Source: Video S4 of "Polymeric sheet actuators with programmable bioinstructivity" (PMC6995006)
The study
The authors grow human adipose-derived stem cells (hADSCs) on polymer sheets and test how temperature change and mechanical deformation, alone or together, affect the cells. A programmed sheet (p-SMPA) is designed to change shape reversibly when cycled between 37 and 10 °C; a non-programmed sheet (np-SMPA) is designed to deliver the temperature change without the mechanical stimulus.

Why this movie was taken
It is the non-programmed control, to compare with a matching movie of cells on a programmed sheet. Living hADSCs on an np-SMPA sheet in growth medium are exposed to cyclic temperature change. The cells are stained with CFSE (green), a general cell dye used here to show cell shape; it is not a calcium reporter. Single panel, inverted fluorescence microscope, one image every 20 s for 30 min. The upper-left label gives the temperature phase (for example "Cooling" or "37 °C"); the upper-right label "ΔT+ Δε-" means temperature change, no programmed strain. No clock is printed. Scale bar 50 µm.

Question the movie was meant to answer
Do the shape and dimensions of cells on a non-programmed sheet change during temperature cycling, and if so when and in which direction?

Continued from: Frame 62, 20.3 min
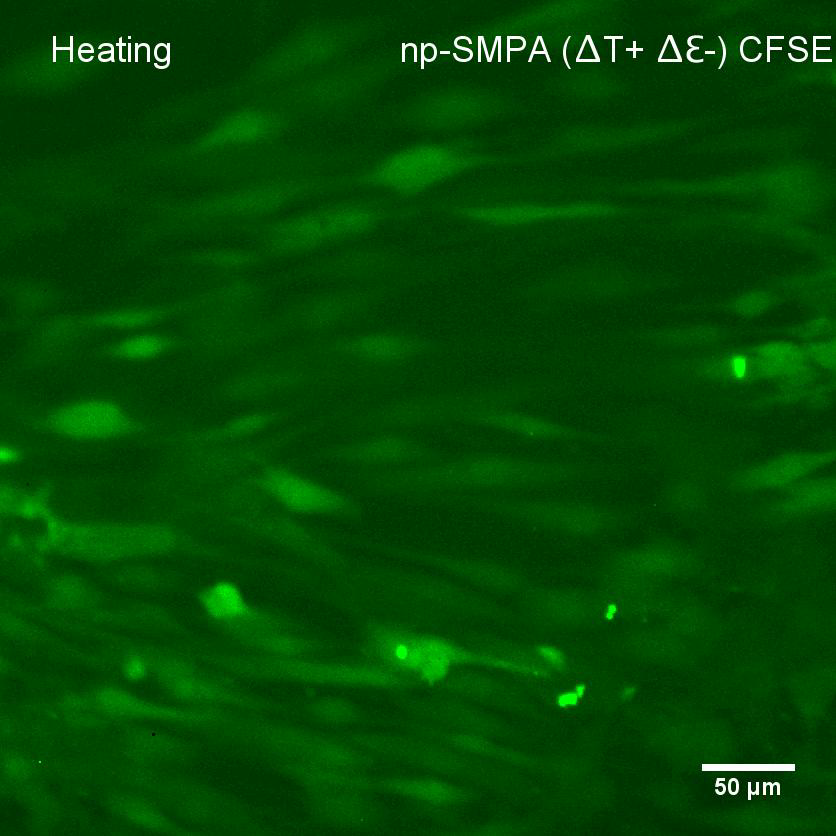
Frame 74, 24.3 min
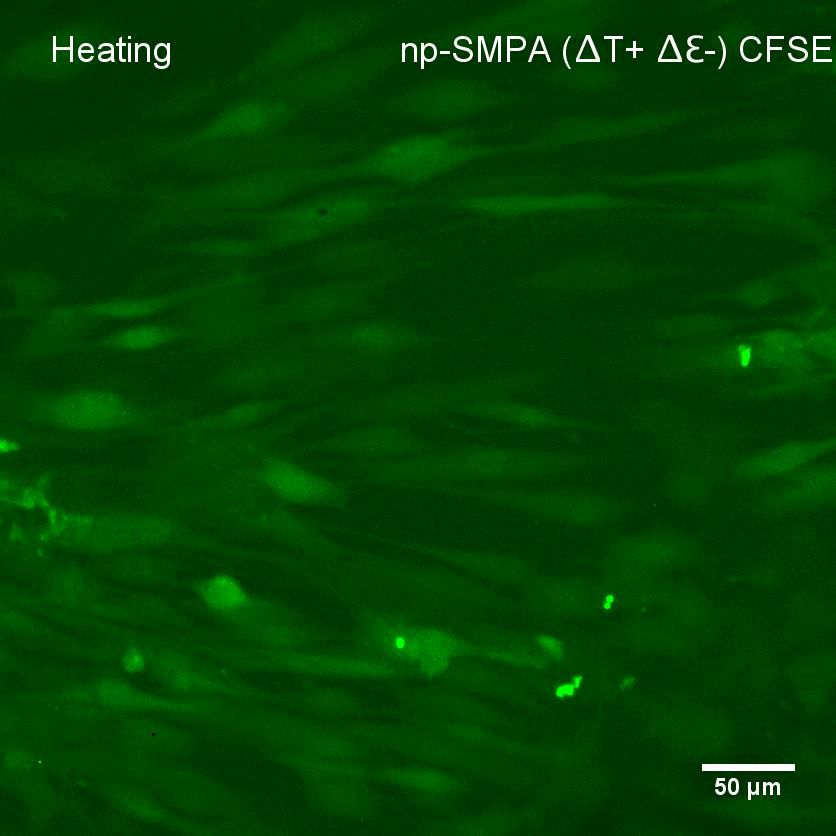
The hADSCs begin to move individually during these four minutes of rewarming, unlike in the cold. The oblique cell draws in one tapered end by about 5 µm, at roughly 1 µm/min, while its other end stays put, leaving it about 57 µm long. The tip keeps a definite corner as it withdraws and the bright cell body shifts the same way, so retraction fits better than blur. The cell cluster at the right edge, carrying a sharp bright fragment, slides about 4 µm away from the central cells, whereas fragments in the lower layer stay together. Drift shared by the whole layer adds about 5 µm.

Recovering myosin activity and adhesion turnover could allow an end to release and cells to pull along their axes; CFSE shows the movement but not the motor. Local sheet deformation could contribute.

The slender upper spindle remains about 85 µm long, so the response is not shared by all cells. The round cell keeps its corners and widens slightly to about 26 µm, close to its size before cooling, while its offset from the layer falls to about 1 to 2 µm. That looks like recovery of its earlier outline, with refocusing as an alternative.

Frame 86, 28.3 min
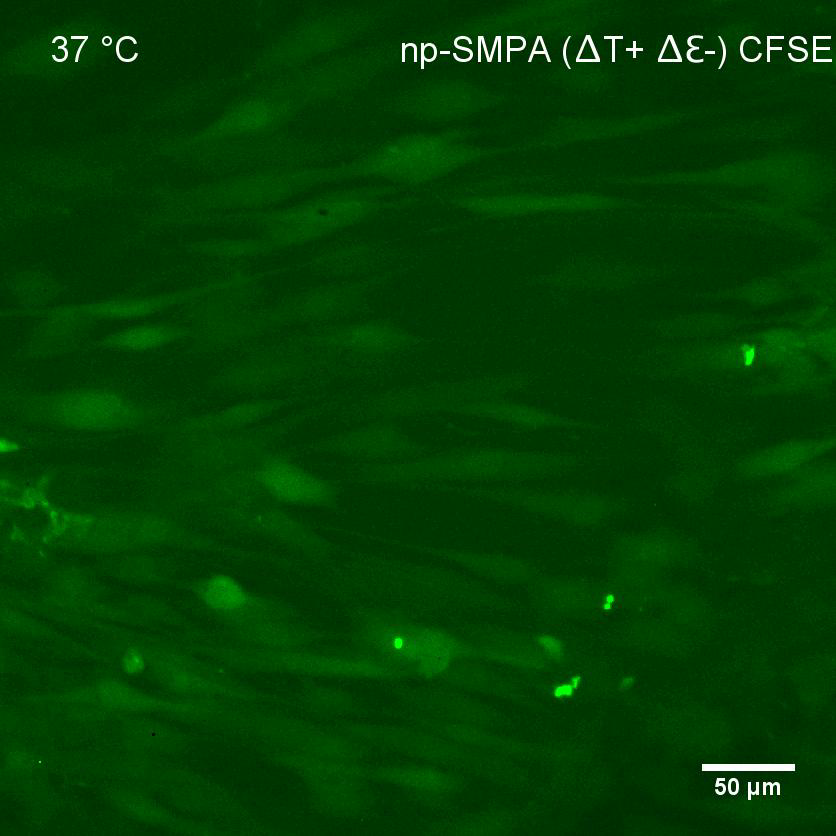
The hADSCs reach the 37 °C setting, labelled from 27.0 min, while individual cells keep moving slowly. The oblique cell continues to draw in the same end, by about 4 µm more, to roughly 52 µm in length, and becomes slightly broader. This steady shortening at about 1 µm/min, with a tip that stays defined, favours retraction as contractility and adhesion turnover recover. The right-edge cluster and its bright fragment slide about another 2 µm away from the central cells.

The slender upper spindle is still about 85-90 µm long, so rewarming does not shorten all spread cells, and no cell visibly swells.

The round cell keeps its corners without lengthening them: it is about 26 µm tip to tip and lies within about 1 µm of its original place in the layer. It has therefore recovered position and much of its outline from before cooling, which is a better description than progressive spreading.

Common drift has nearly stopped, as expected once the sheet is near a steady temperature, so the remaining differences between cells are not sheet translation. CFSE dims in cell bodies while most outlines persist, which fits bleaching.

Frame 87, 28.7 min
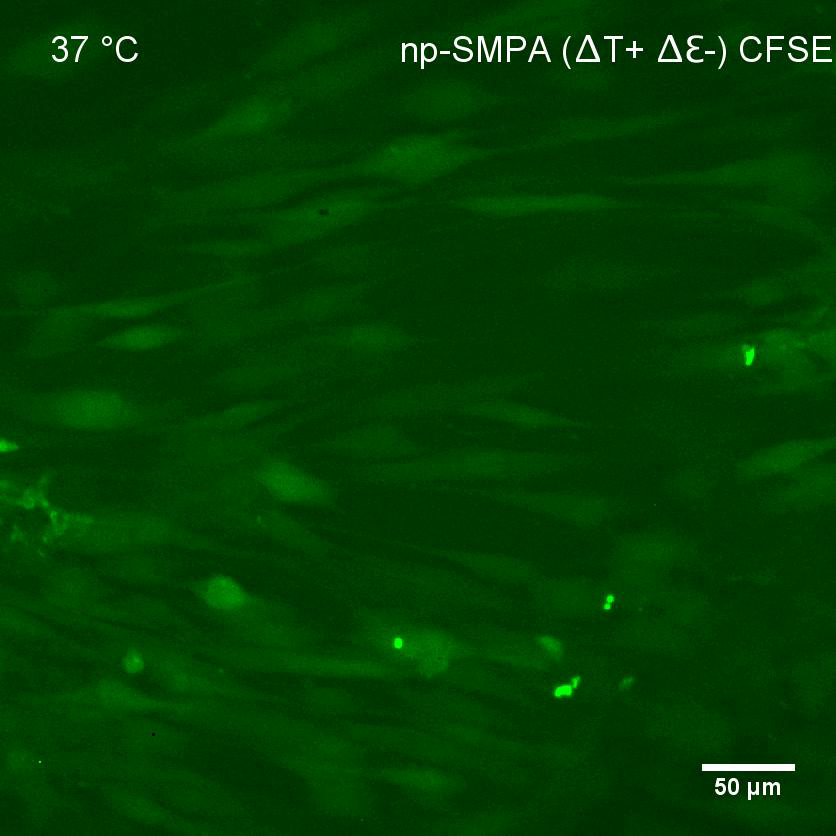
The hADSCs show no resolvable shape change over these 20 seconds, under two minutes into the 37 °C phase. The slender upper spindle still spans about 87 µm, the oblique cell keeps its shortened, blunt outline, and cells and fragments hold position to within about 1 µm. At the 1 µm/min pace of the preceding minutes, the oblique cell's tip would move only about 0.3 µm in this time, so the lack of a visible step does not show that retraction has ended.

The round cell keeps its corners at about 26-28 µm tip to tip, with neither clearly growing. That adds a little weight against active respreading, and the cell's identity stays unresolved. The small compact body below it keeps its size of about 12 µm and its place, so it shows no response either.

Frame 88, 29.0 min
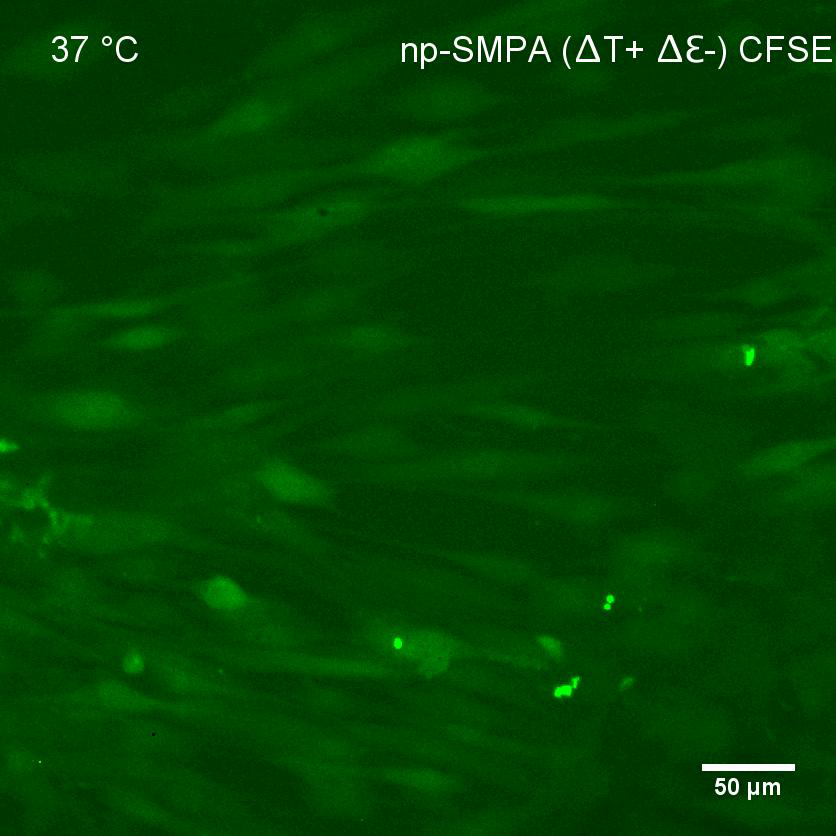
The hADSCs again show no resolvable shape step, two minutes into the 37 °C phase. The slender upper spindle still spans about 85 µm, the oblique cell stays near 50 µm, and cells and fragments hold position to within about 1 µm. Twenty seconds is too short to see the slow withdrawal of the oblique cell's tip, so this interval neither adds to it nor argues against it.

CFSE and background brighten by roughly 5-10% together, so illumination rather than dye is changing. Several spindles in the upper and central layer look softer at their flanks and tips, but their bodies do not move or thicken as retracting cells would, so a small focal shift is the better explanation there.

The round cell keeps its corners at about 26-27 µm tip to tip, giving no new support for active respreading.

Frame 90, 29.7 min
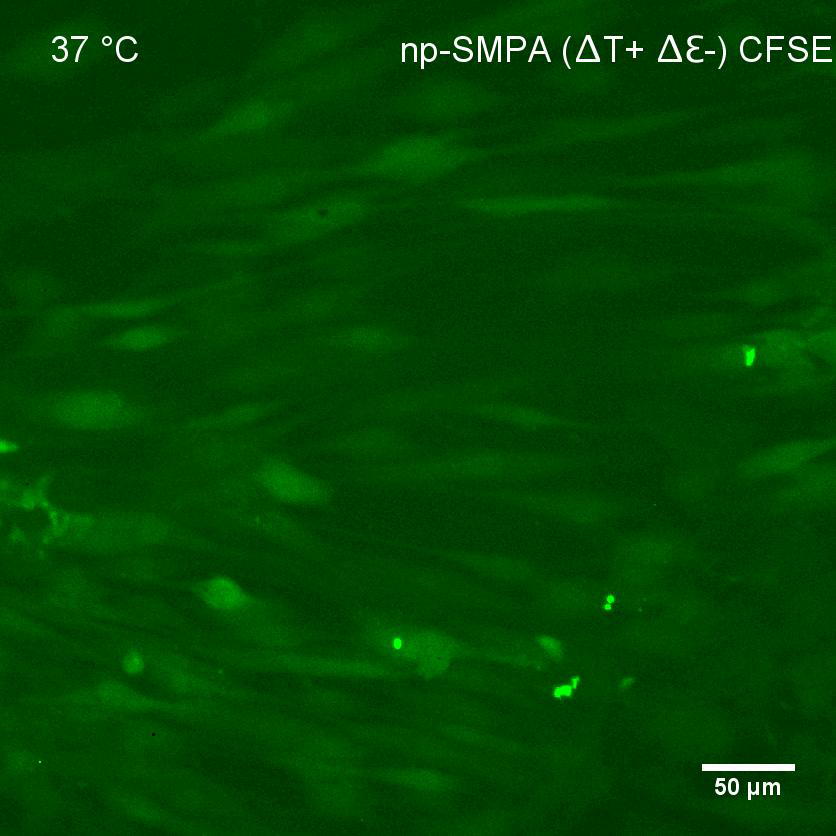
The hADSCs remain quiet on the scale of these 40 s, nearly three minutes into the 37 °C phase. The slender upper spindle still spans about 85-87 µm, most cells and fragments hold position to within about 1 µm, and the round cell keeps its corners at about 26-28 µm. The oblique cell's tip lies about 1 µm further in, within error but in line with its slow withdrawal.

Across this cooling and rewarming cycle, cold therefore left the spread cells almost unchanged, and rewarming restored movement in some of them. The oblique cell has lost about 11 µm from one end, and the right-edge cluster has slid several micrometres relative to the central cells, while the slender spindle kept its length. So there is no common lengthening or shortening. Existing actin bundles and adhesions probably held the outlines while motor activity was slow, and recovered motor activity and adhesion turnover probably allowed the later local movement. Changes in height, tension or microtubules would escape CFSE.

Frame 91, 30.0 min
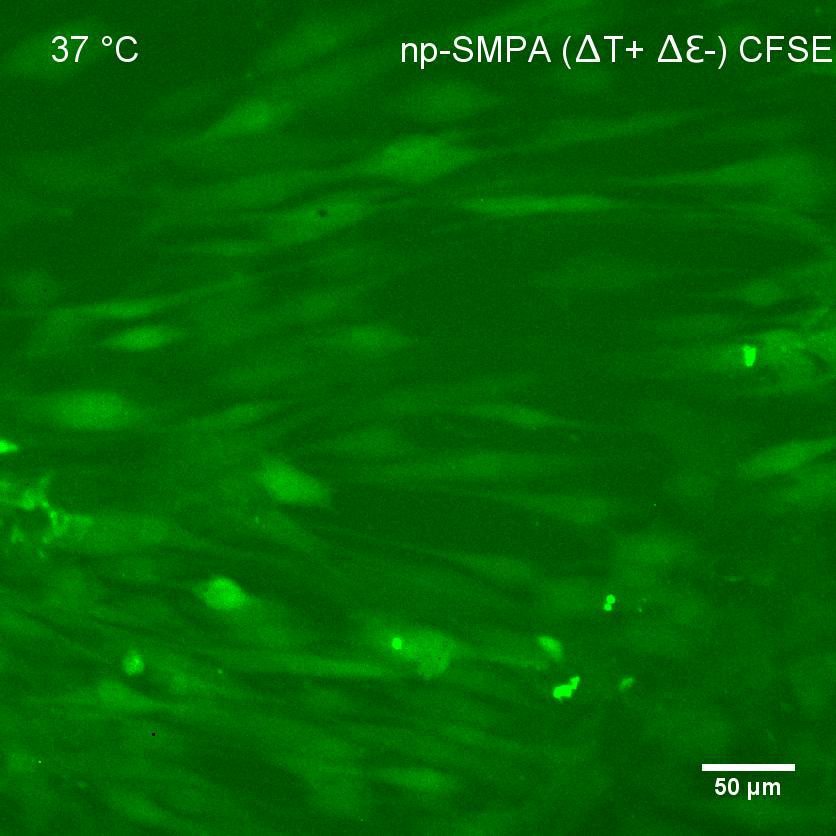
The hADSCs show no sudden change at the last image, three minutes into the 37 °C phase. The slender upper spindle spans about 83-86 µm and the round cell about 26-28 µm tip to tip, with cells and fragments in place to within about 1 µm.

CFSE brightens abruptly by nearly half in all cells and in the background, as at 19.3 min. Cells cannot gain covalently bound dye together in 20 s, so illumination or exposure is the likely cause. The faint central and lower spindles stand out again in their old positions with tapered flanks, confirming that they had not retracted or detached.

The oblique cell, by contrast, does not regain its starting length of about 60 µm: even in the brighter image it measures about 50 µm, and the missing part is all at one end, where the tip keeps a definite corner. Dim light therefore cannot explain its shortening, and local retraction during rewarming is the better reading. The small compact body keeps its size; its more angular look comes with the brighter signal.

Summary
Adherent hADSCs hold a spindle shape by balancing actomyosin tension against integrin adhesions to the sheet. Cooling should slow myosin, ion pumps and adhesion turnover, and disassembles microtubules in most vertebrate tissue cells (PMC3555736). CFSE shows outlines, not this machinery.

During cooling (0 to 8 min) and the 10 °C hold (to 19 min), the spread cells kept their lengths and tapered ends: the slender upper spindle stayed at 85-95 µm and the oblique cell at about 60 µm. The layer shrank evenly by only about 0.8%, probably with the sheet, and from about 7 to 18 min most cells moved less than 1 µm relative to one another. The round cell was the exception: by 3 min it lost about a quarter of its outline area and shifted 8 µm within the layer.

Rewarming (19-27 min) reversed the layer's contraction and the round cell's shift, and some cells began to move individually. The oblique cell drew in one end at about 1 µm/min, and the right-edge cluster slid 7-10 µm from the central cells by 30 min. The slender spindle did not shorten. The layer ended about 20 µm from its start, probably through sheet or stage movement. Brightness steps shared with the background, notably at 4-5, 17.3, 19.3 and 30.0 min, were not cell responses.

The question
Cell dimensions hardly changed with temperature as a group. The 0.0, 7.0 and 15.0 min frames show this for cooling and sustained cold, and the slender spindle was still 83-87 µm long at 30.0 min. Passive shrinkage with the layer was under 1 µm per cell.

Two individual cells changed. The round cell contracted on cooling, from about 26 × 21 to 24 × 18 µm, and widened again to 26-28 µm on rewarming. The oblique cell shortened only after rewarming began, from about 60 to 50 µm by 30.0 min. In the matching programmed-sheet movie, the layer instead lengthened by about 8-9% along one axis and narrowed by about 5% across it on cooling, so the common strain there is about tenfold larger. Cell height, volume, later cycles and delayed responses remain untested.

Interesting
1. The round cell moved 8-9 µm away from a faint neighbouring body on cooling, stayed there through the hold, and was back within 2 µm by 20.0 min. Its offset followed temperature phase, not layer drift. It may be a loosely tethered cell that recoils, or one that contracts as microtubules are lost; drug-induced microtubule loss rounds some cells through RhoA (PMC7399486). I am sure of the displacement, unsure of the cause. Z-stacks with membrane and microtubule markers, with and without a ROCK inhibitor, would test it.

2. Movement between cells appeared with rewarming: over similar spans of seven to nine minutes, 38-48% of the layer shifted more than 2 µm locally when warm, against 5-12% in the cold. Recovered contractility and adhesion turnover could explain this. Bending of the sheet is an alternative, although the cell-free sheet's grid kept its spacing from about 21 min on. Confidence in real relative movement is fairly high, in its motor cause moderate. Live F-actin and adhesion imaging with myosin inhibition would help.

3. A small CFSE-poor spot stays within the same upper-left cell at 0.0, 15.0 and 28.3 min. It could be a vacuole or lipid droplet, or a particle or gap masking the dye. Confidence in its identity is low; lipid and endolysosomal dyes with confocal sections would distinguish these.

